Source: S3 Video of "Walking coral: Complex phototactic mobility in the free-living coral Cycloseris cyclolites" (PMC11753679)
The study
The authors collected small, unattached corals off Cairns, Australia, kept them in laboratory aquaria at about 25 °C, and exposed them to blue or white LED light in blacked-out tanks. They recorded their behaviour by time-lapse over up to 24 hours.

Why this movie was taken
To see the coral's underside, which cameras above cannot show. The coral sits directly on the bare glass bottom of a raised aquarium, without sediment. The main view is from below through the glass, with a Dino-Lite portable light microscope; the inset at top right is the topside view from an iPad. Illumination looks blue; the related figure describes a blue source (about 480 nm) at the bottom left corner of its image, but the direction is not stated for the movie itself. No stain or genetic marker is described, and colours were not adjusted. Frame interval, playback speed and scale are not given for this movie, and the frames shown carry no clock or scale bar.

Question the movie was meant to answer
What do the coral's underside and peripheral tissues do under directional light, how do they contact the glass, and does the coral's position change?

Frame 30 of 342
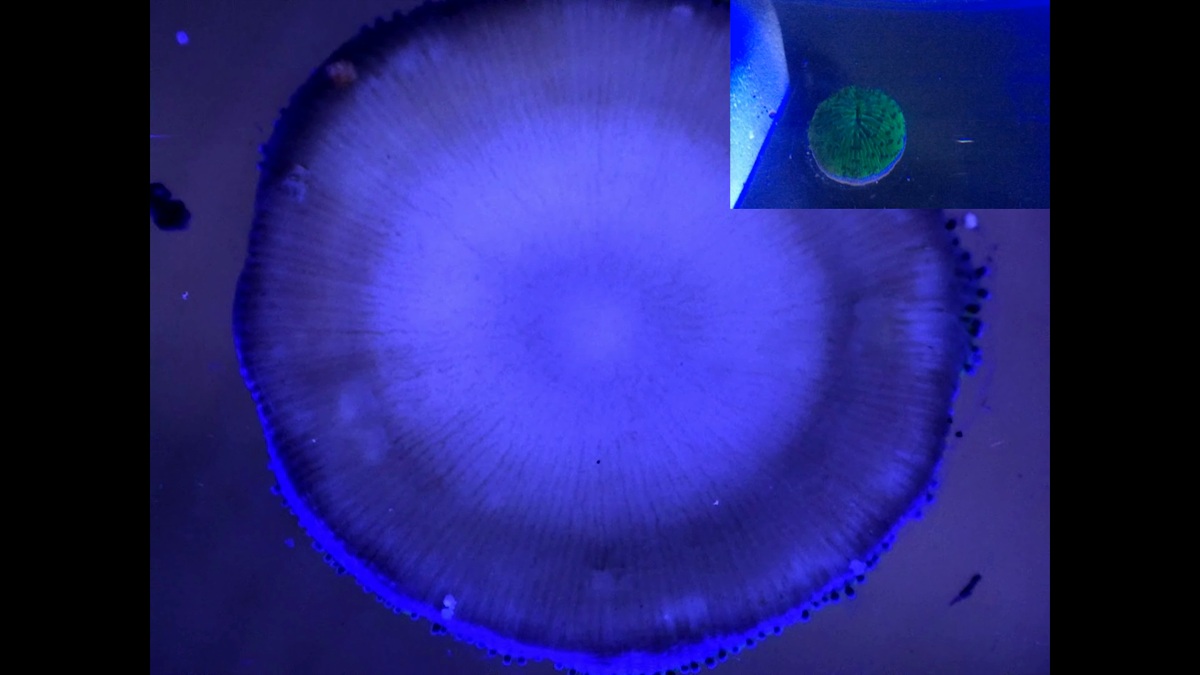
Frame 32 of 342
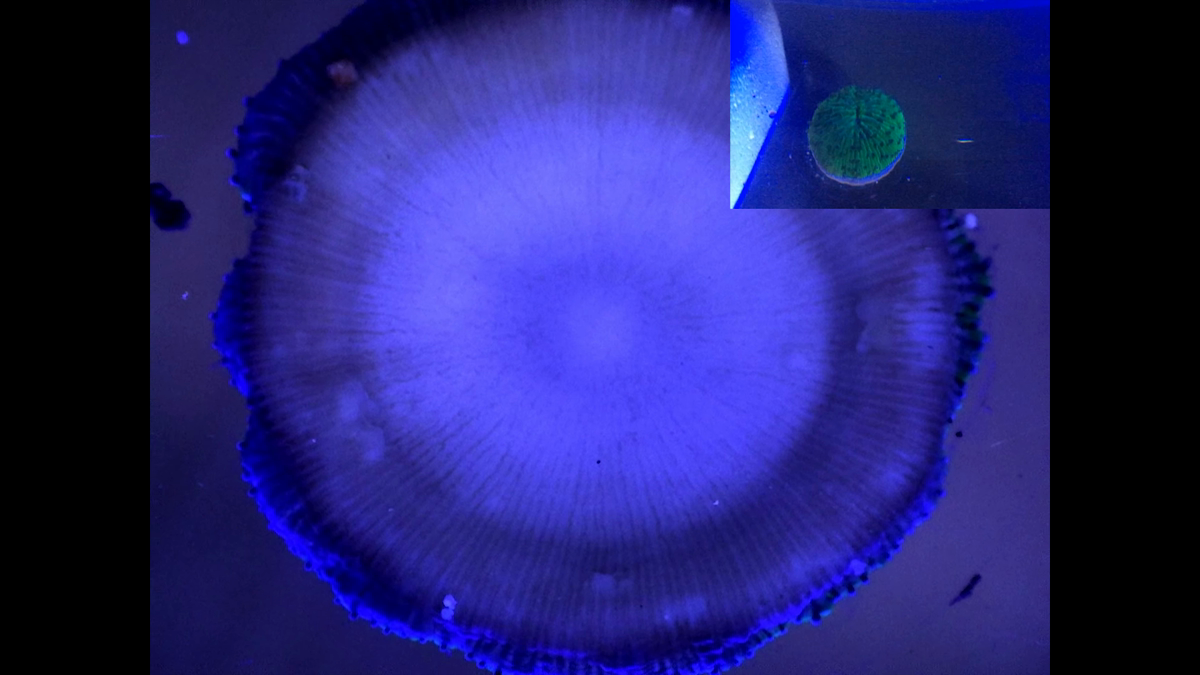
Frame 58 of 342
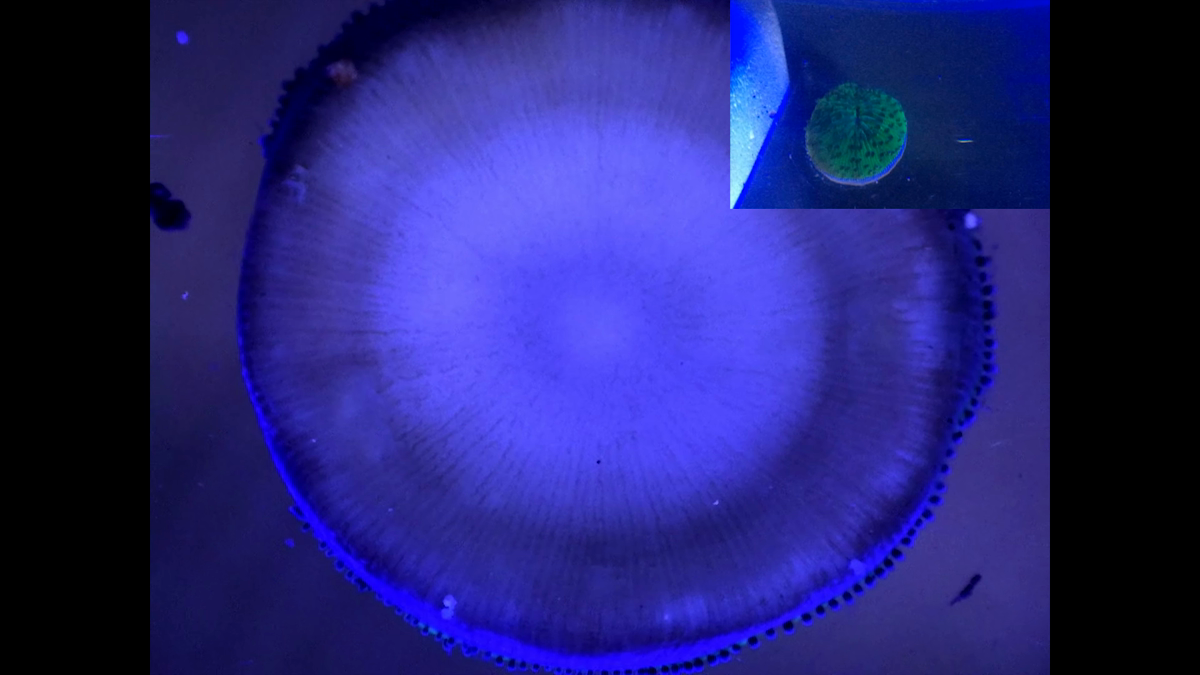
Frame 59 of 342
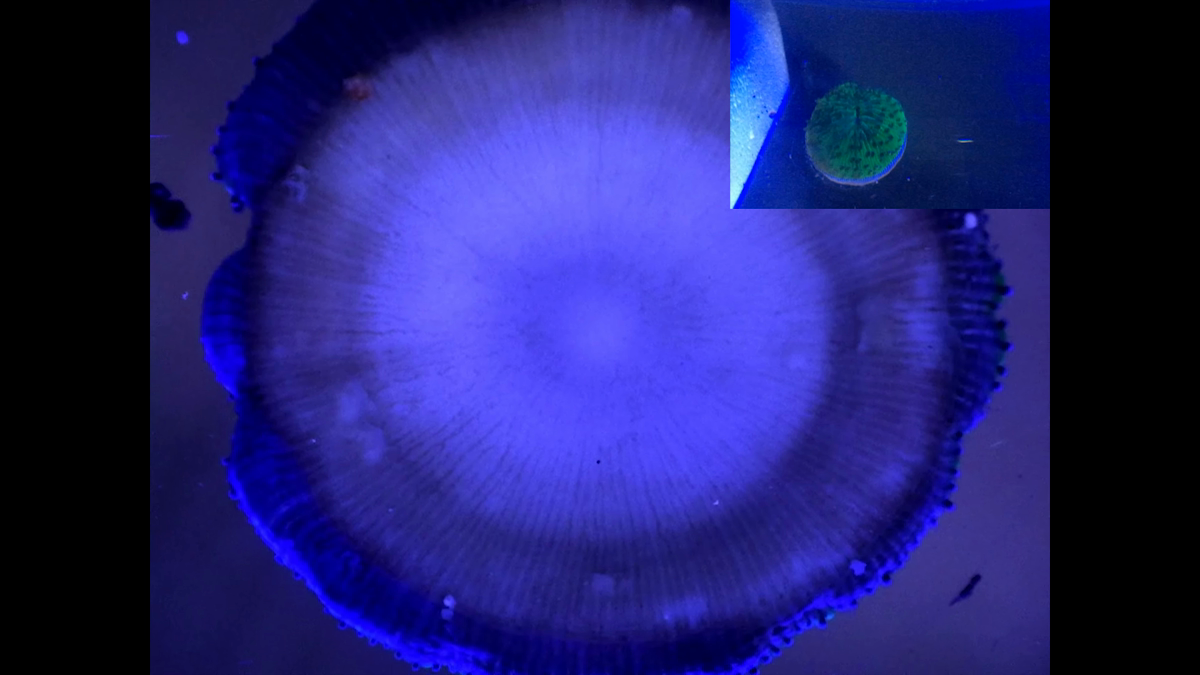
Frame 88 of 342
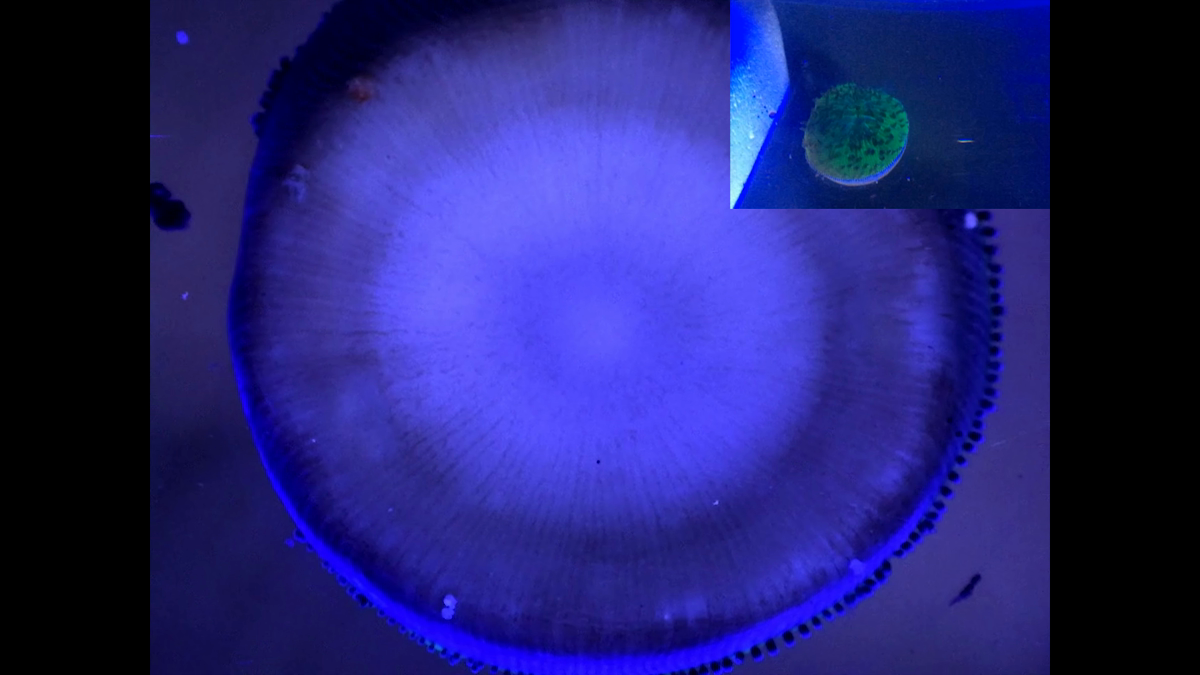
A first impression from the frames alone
Resting inflation rises from cycle to cycle as the strokes become effective, and falls when travel stops. Seen: between the early strokes the skirt returns to a thin band (frames 20, 49-58, 78-88). Later it stays progressively wider at rest (137-158, 176-193, 215-228, 244-256). From above the disc also looks larger, with a pale flank that grows after about frame 69 and is gone by 342. Step size rises over the same period from no clear travel to about 13% of disc width, while the beat interval stays loosely similar. Travel ends as the skirt collapses (318-342). Inference: a slow tonic inflation state may set how far each beat carries the body, by unweighting the skeleton or lowering friction, while a separate fast rhythm sets when it moves. This would explain why the first three strokes are visible but fruitless.

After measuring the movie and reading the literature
Walking coral beats before it starts to move
In one filmed walk by one mushroom coral, the first 4 of 11 skirt beats carried it nowhere and the next 6 carried it further each time while its resting tissue stayed more swollen; whether the swelling causes the longer steps is untested, and the steps kept growing after the skirt seen from below had stopped widening.

First, what could not be tested: only one bout by one coral shows the underside, no late beat starts from a deflated skirt, and nothing was manipulated. Cause is therefore open. The one detrended test, beat-to-beat change in resting skirt against change in step, came out against the proposed link (rho 0.14).

What is seen is clear. From below, the coral swells a dark skirt around its skeleton and beats it every 27-36 frames. I tracked the skeleton by its central boss and the skirt edge in the same moving frame. The first 4 of 11 beats rock the skeleton by 2-4 px and net travel is under 1 px each. The next 6 carry it 10, 23, 50, 64, 81 and 91 px, the last about an eighth of the disc. The eleventh is a retraction giving 15 px, and travel almost ceases.

Over the same time the skirt stops returning to its earlier width. On the right its resting edge moves from 364 to 405 px by beats 5-6 and 431-440 px by beats 7-8; the left lags, staying flat for three beats. From above, width goes from 93 to 116-118 px and back to 98 px.

Resting edge ranks well with step (0.93), but so does beat number (0.86). From beat 7 to 10 the resting edge is flat while the step nearly doubles, although topside width creeps up 3 px and ranks with step over those four beats (0.95). Beats 5 and 6 start from the same edge and differ twofold; beat 11 starts well inflated and yields little. A permissive threshold fits better than graded control, but it rests on about 7 px between beats 4 and 5, and a common arousal programme fits nearly as well. Recruitment of the leading skirt is another candidate, off the frame when steps are largest.

S4, a side view, repeats the ramp (1 of 4 movies): shifts of 15-27 px at first, later 103-143 px (similar). It does not confirm idle beats, since its early shifts are not zero, and its swelling was judged by eye.

A caution for reuse: inset and main view drift from +7 to -8 frames.

The paper, with Figs 2-4 viewed, reports inflation, a series of 'jumps' and deflation. It does not report idle beats, steps per beat or their relation to resting inflation, and searches found none, though the burrowing-coral paper PMC4830954 was not opened.

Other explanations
1. Shared time course (about 33%): inflation and step both rise in one arousal programme, neither causing the other. For: order correlates 0.86 over 11 beats and 1.0 over the first 10; detrended changes unrelated. Against: nothing decisive. Not excluded.

2. Recruitment of the skirt alone (about 20%): early left-hand strokes throw out separate lobes and by beat 7 the left skirt is nearly continuous (by eye). Untested when steps are largest, because the leading edge is off the frame after about frame 230.

3. Changed contact (about 5%): release from an initial bond, or mucus. For: debris ring at the starting outline. Against: beat 11 is small though the coral is free.

4. Artefact (about 2%): no cuts or magnification change found. The inset exposure change near frame 97 and clock mismatch weaken only the inset evidence, including the pale flank.

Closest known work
Nearest opened: PMC11753679 (source, read). Same: inflation, a series of pulses, then deflation, with inflation said to aid movement. Left as new: the count of fruitless beats, the step ramp, and its partial parallel with resting inflation, in one bout.
PMC9174229 (passages opened): burrowing coral Deltocyathoides; mentions automobility, but is about life cycle.
PMC4830954 (NOT opened, abstract opening only): automobility by repeated expansion and contraction of peripheral tissue; may contain more than I could see.
Yamashiro and Nishihira 1995 and Chadwick-Furman and Loya 1992: known only through the source paper, not read.

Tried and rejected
Inset area by colour threshold: loses the shadowed side and jumps with exposure, replaced by width. Frame-by-frame alignment of inset with main view: clocks differ by up to 8 frames. Lower-left sector edges: failed at two thresholds. S4 fringe height and strain as measures of inflation: inconsistent. Stroke amplitude as predictor: -0.12, but measured on one flank; in late beats the leading edge is out of view. The claim that S4 confirms idle opening beats: dropped, its early shifts are not zero. PMC4830954 not opened for lack of calls.

